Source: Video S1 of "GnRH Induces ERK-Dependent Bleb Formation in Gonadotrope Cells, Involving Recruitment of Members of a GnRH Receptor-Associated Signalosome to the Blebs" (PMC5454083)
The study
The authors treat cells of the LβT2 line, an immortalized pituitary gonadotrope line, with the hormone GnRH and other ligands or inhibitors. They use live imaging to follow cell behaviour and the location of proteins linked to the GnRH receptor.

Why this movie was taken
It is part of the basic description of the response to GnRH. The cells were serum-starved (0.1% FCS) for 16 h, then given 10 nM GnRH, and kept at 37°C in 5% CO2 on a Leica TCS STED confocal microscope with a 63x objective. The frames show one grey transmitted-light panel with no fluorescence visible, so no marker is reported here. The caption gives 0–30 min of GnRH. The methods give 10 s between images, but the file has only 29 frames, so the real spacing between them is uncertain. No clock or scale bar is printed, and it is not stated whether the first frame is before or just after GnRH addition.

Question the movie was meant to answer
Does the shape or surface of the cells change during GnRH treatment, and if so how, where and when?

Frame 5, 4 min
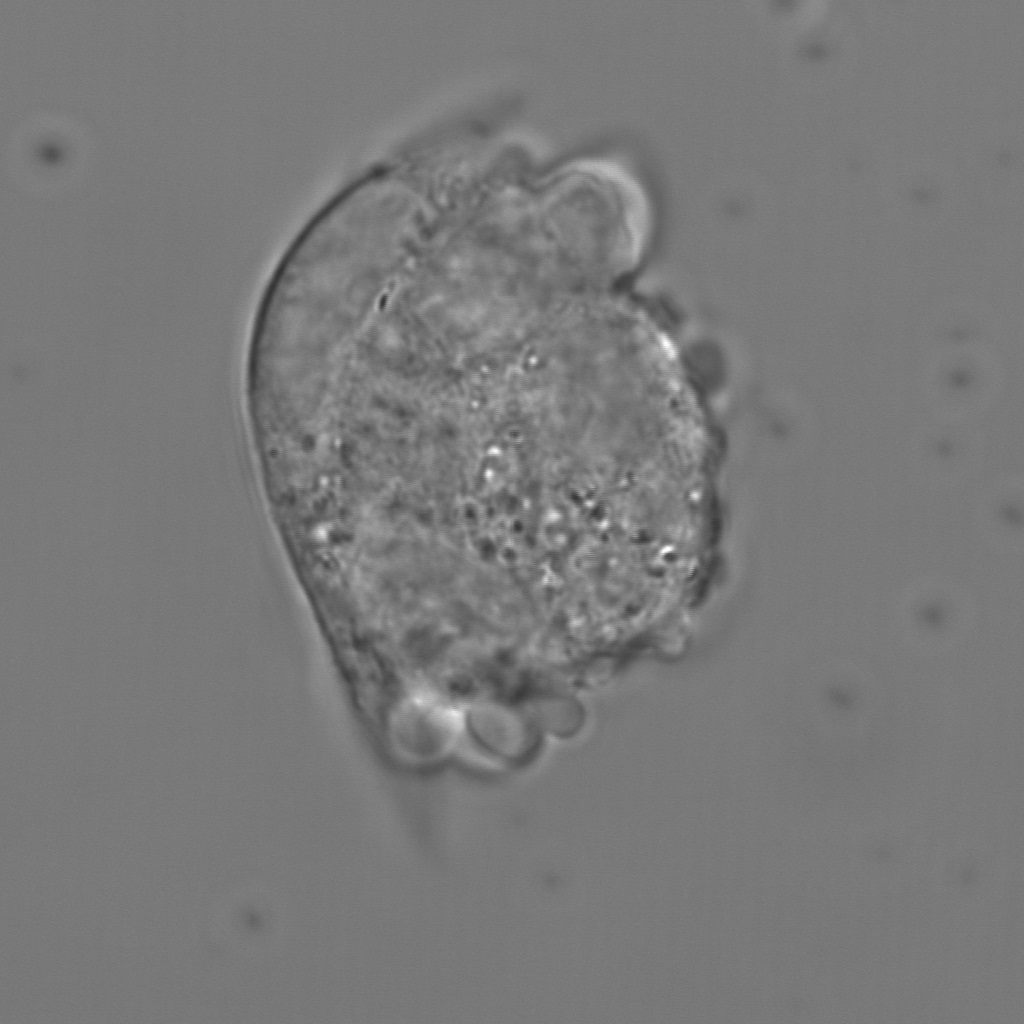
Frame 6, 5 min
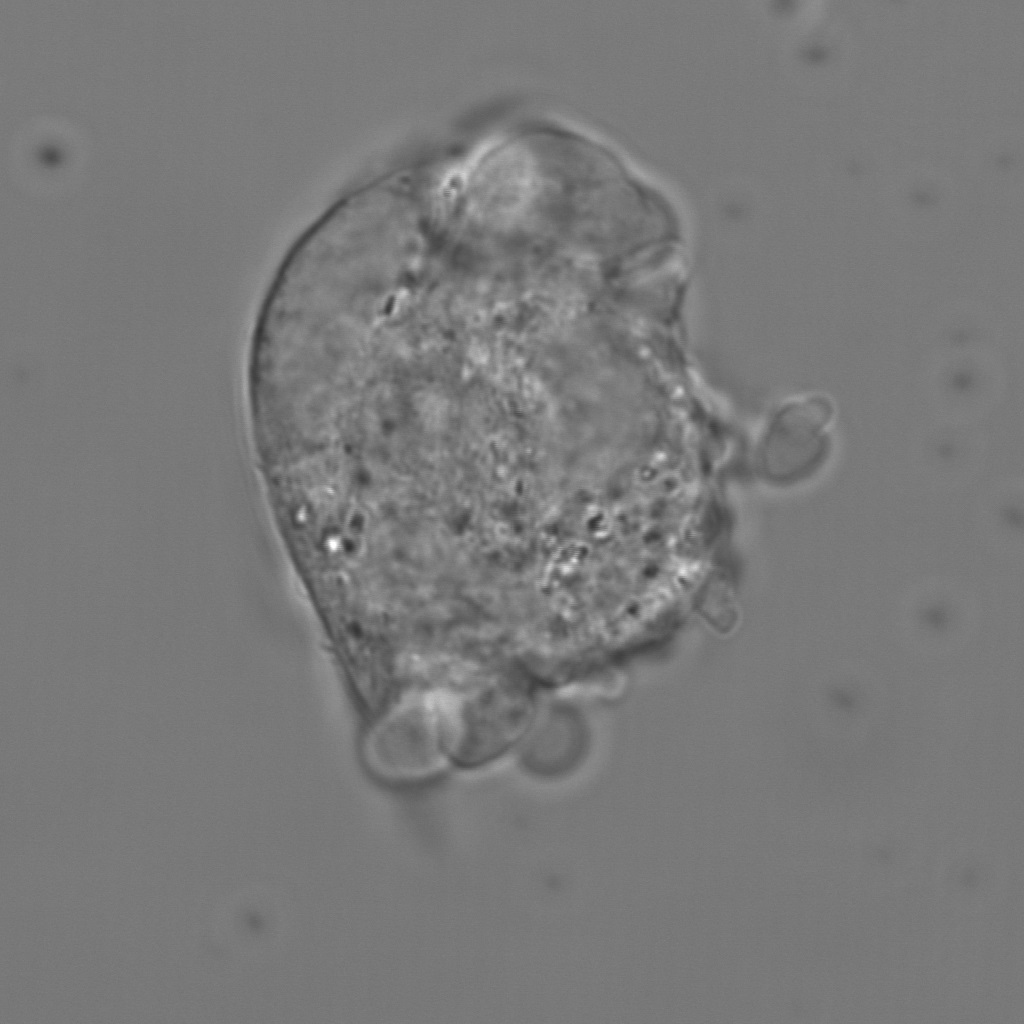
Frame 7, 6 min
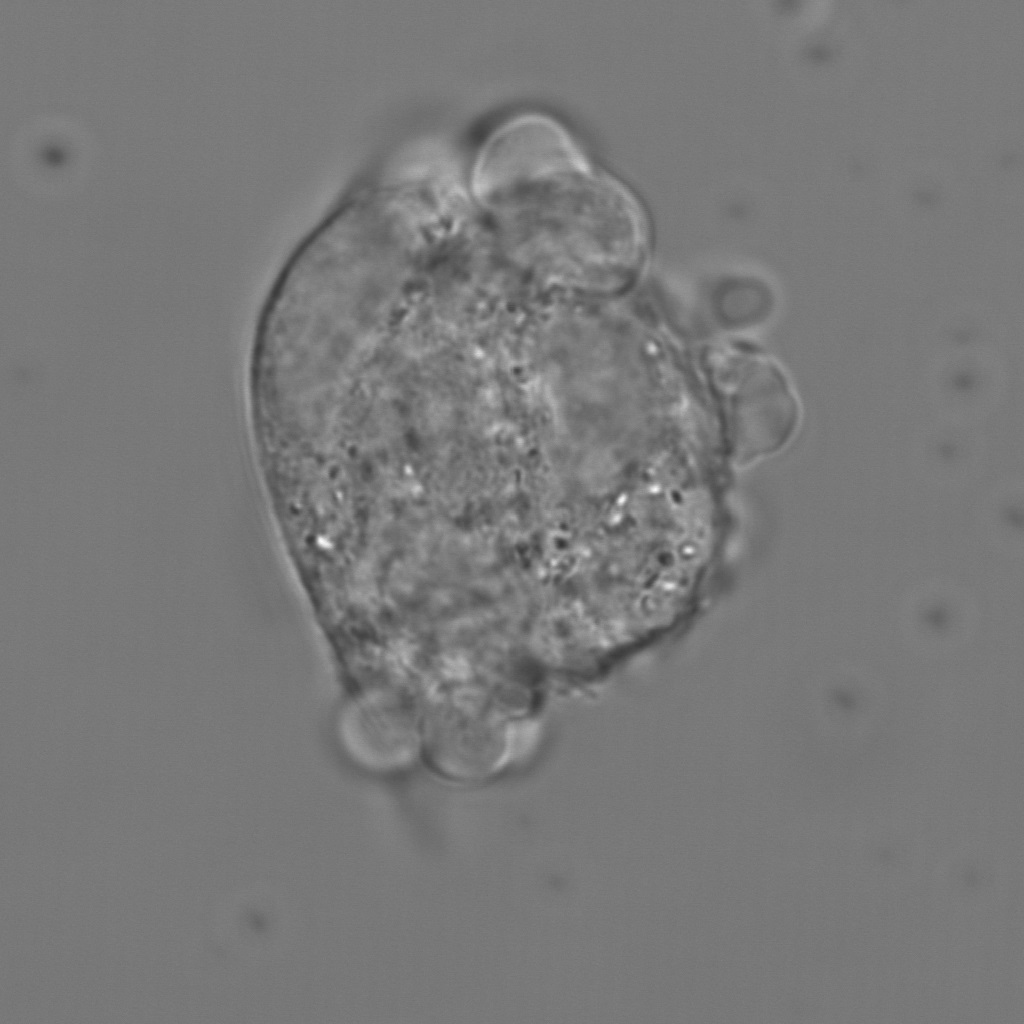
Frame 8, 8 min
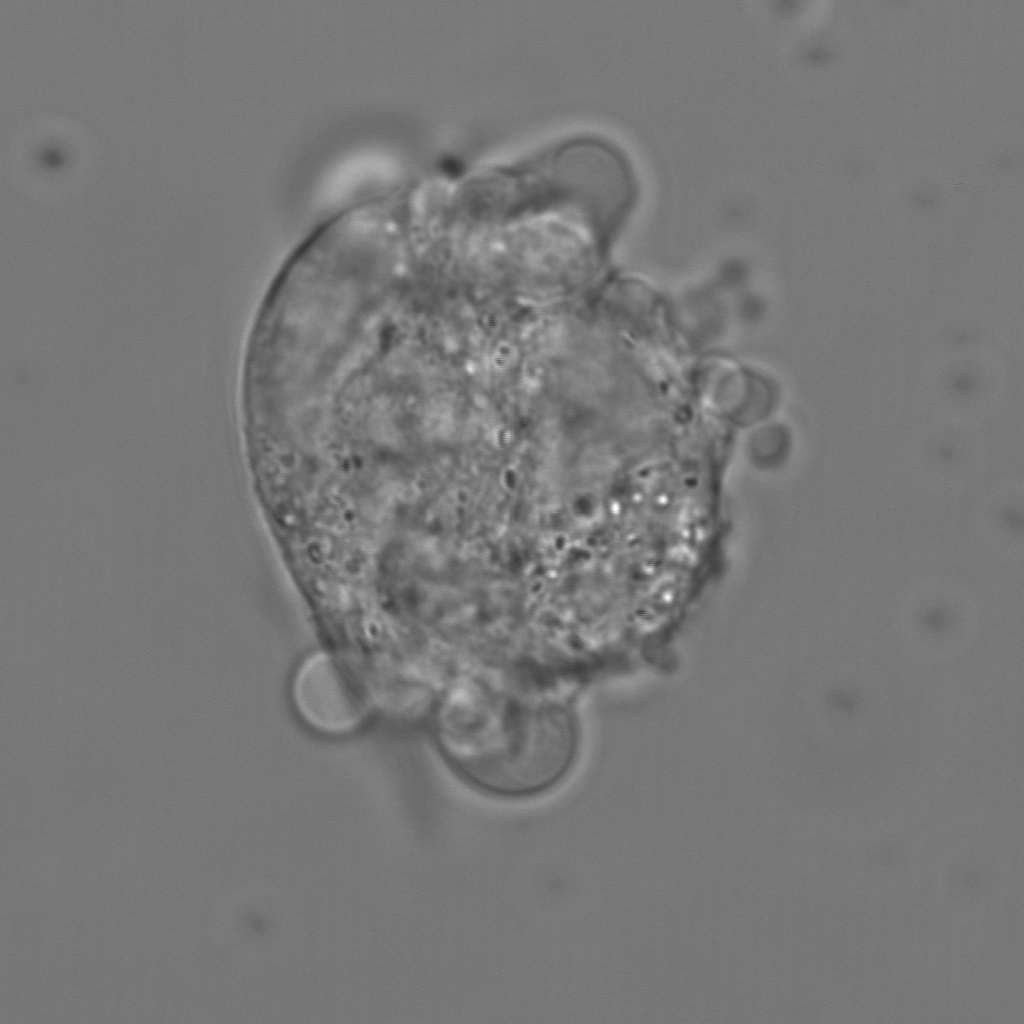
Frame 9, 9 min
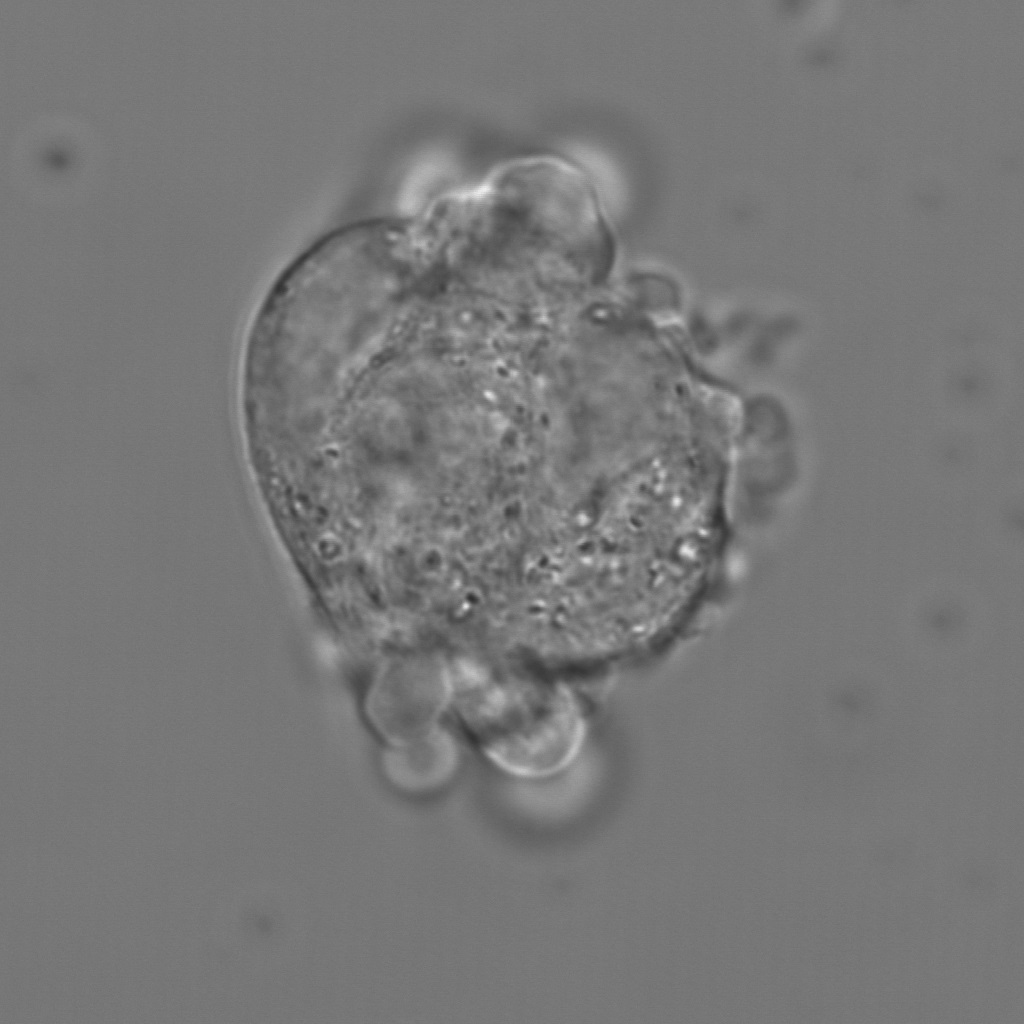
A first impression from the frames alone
Bleb sites outlive the blebs: fixed spots re-fire for most of the movie. Seen: a bulge at the mid free edge at 4 min is followed near the same place by a stalked protrusion (5 min), a broad bleb (6 min), a beaded chain (10-11 min), a finger (14 min), low blebs (16-22 min) and a small cluster up to 30 min. Neighbouring membrane stays flat for long stretches, and the lower corner across the seam behaves similarly from 8 to 24 min. Known: a single bleb usually ends when cortex rebuilds and contracts. Inference: repair does not fully restore membrane-cortex attachment, so the site keeps a memory, perhaps through locally low active ezrin, local calcium entry, clustered GnRH receptor signalling, or a lasting geometric weak point. Sites clearly differ in persistence, but one group cannot show which of these holds the memory.

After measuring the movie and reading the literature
Blebs crowd a few zones on one clump
On one clump of hormone-treated pituitary cells, bubble-like bulges keep crowding into a few stretches of the surface for about half an hour while one flank stays smooth, but the images are too far apart to show that any exact spot bulges, heals and bulges again, and the one other cell filmed does not show it.

What could not be tested comes first. Whether one exact spot blebs, heals and blebs again needs images every few seconds in depth, and a memory of the site needs cortex and linker markers. Neither exists here, and the one other movie speaks against fixed sites.

What is seen, on one clump: blebs are not scattered evenly. They crowd at the top notch, the bottom corner and the middle of the right free edge, while the left flank stays smooth. Mid-edge sectors carry protrusions in 18-20 of 25 frames, membrane 25-45 degrees lower in 1-3, and most of the flank in 0-1. A static speck inflates the first number, but the clustering holds in frames 6-23, where it is absent, and when only every third frame is kept. It is weaker in frames 6-11 than later. The shift test cannot tell repeated blebs from one lasting structure.

The stronger wording, fixed spots that re-fire, is not supported. The 4-min bulge arises higher on the edge than the stalk that follows; early activity spans about 45 degrees. From frame 12 it settles into a window of about 6 um, wider than one bleb and often holding two or three. The zone is empty in no frame at two thresholds and in two frames at the strictest. A similar oval in frames 17-20 may be one lasting bleb. In frames 24-29 the site is mostly blurred. The clock is unreliable: Fig. 1A uses the same movie with labels that do not fit even spacing, and a bleb is said to last 1-2 min.

In Video S2, also GnRH-treated, bulges travel round the cell, and the clustering vanishes on thinning. Still images in Figs 2 and 4 often show blebs all round. Zoning is therefore claimed for one clump only.

The likeliest cause is ordinary but untested: lasting differences in attachment, junctions, geometry or cortex strength. Two zones sit at the ends of a visible seam, and a small step marks the mid zone before its first large bleb, which favours prior weakness over memory. The nearest paper I opened, PMC9337749, already names weak cortex, few linkers, contraction and curvature as setting bleb position, and describes consecutive blebs. A retraction model needs no site memory. What is left as new is one instance in gonadotropes, so interest is low. The source paper shows these blebs but, in the passages read, does not discuss their position.

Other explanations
1) True local memory: incomplete repair makes the same spot fail again. About 12%. For: narrow zone occupied after frame 12, surviving thinning. Against: early wandering, no clear empty interval, edge step before the first bleb, roving in Video S2. 2) One or a few long-lived, shape-changing blebs or a tethered fragment. About 18%. For: zone almost never empty, similar oval in frames 17-20. Against: large shape changes in frames 6-15. Frame interval too long to exclude. 3) Projection of different depths onto one edge position. About 10% as the main cause, and probably contributes. For: focus shifts, blurred blebs in frames 24-29. Against: sharp in-focus blebs in several of frames 12-21. 4) Debris or drift: rejected as the main cause (clustering holds in speck-free frames 6-23), but debris does inflate the automatic count in frames 1-5 and 24-29. 5) Receptor or calcium hot spots: untestable here; in Fig. 1B the receptor decorates bleb membrane generally.

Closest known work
Nearest: PMC9337749 (review, passages opened): bleb position is set by local cortex disruption, low membrane-cortex linkers, local contractility or curvature; cortex contraction at the end of a bleb can drive retraction or a consecutive bleb. Same: zoned and consecutive blebs. Left as new: only the instance on one GnRH-treated gonadotrope clump. PMC5532237 (passages opened): geometry predicts bleb sites in Dictyostelium, concave regions preferred; differs in being chemotaxing amoebae. PMC4632591 (passages opened): retraction raises pressure and may trigger a new bleb 'somewhere on the cell'; no site memory needed. PMC7588466 (abstract only): E-cadherin confines blebs to the leading edge of migrating cells. PMC4328143 (abstract only): stable polarized bleb. PMC9016622 (opened, hits only in the reference list; abstract): thrombin-induced blebbing. PMC5595155 (passages opened): cites GnRH-evoked localized subplasmalemmal calcium signals (Dang 2014), itself not available.

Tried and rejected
Morphological body outline swallowed the blebs. Third-order outline fit wrongly marked the smooth left flank as protruding (86-100% occupancy over 150-190 deg); replaced by a low-percentile outline, which leaves the flank at 0-1/25 over 135-165 deg. Per-frame peak angles were contaminated by debris at 46 and -30 deg and not used. Patch correlation to separate re-firing from a lasting bleb was inconclusive because bare edge scores higher. Gap count found no empty frame at two thresholds and two at the strictest, so it does not show re-firing. Drift rejected. A first run gave no output. Nine literature searches returned no paper on a recurring bleb spot in gonadotropes; this is a limited search.

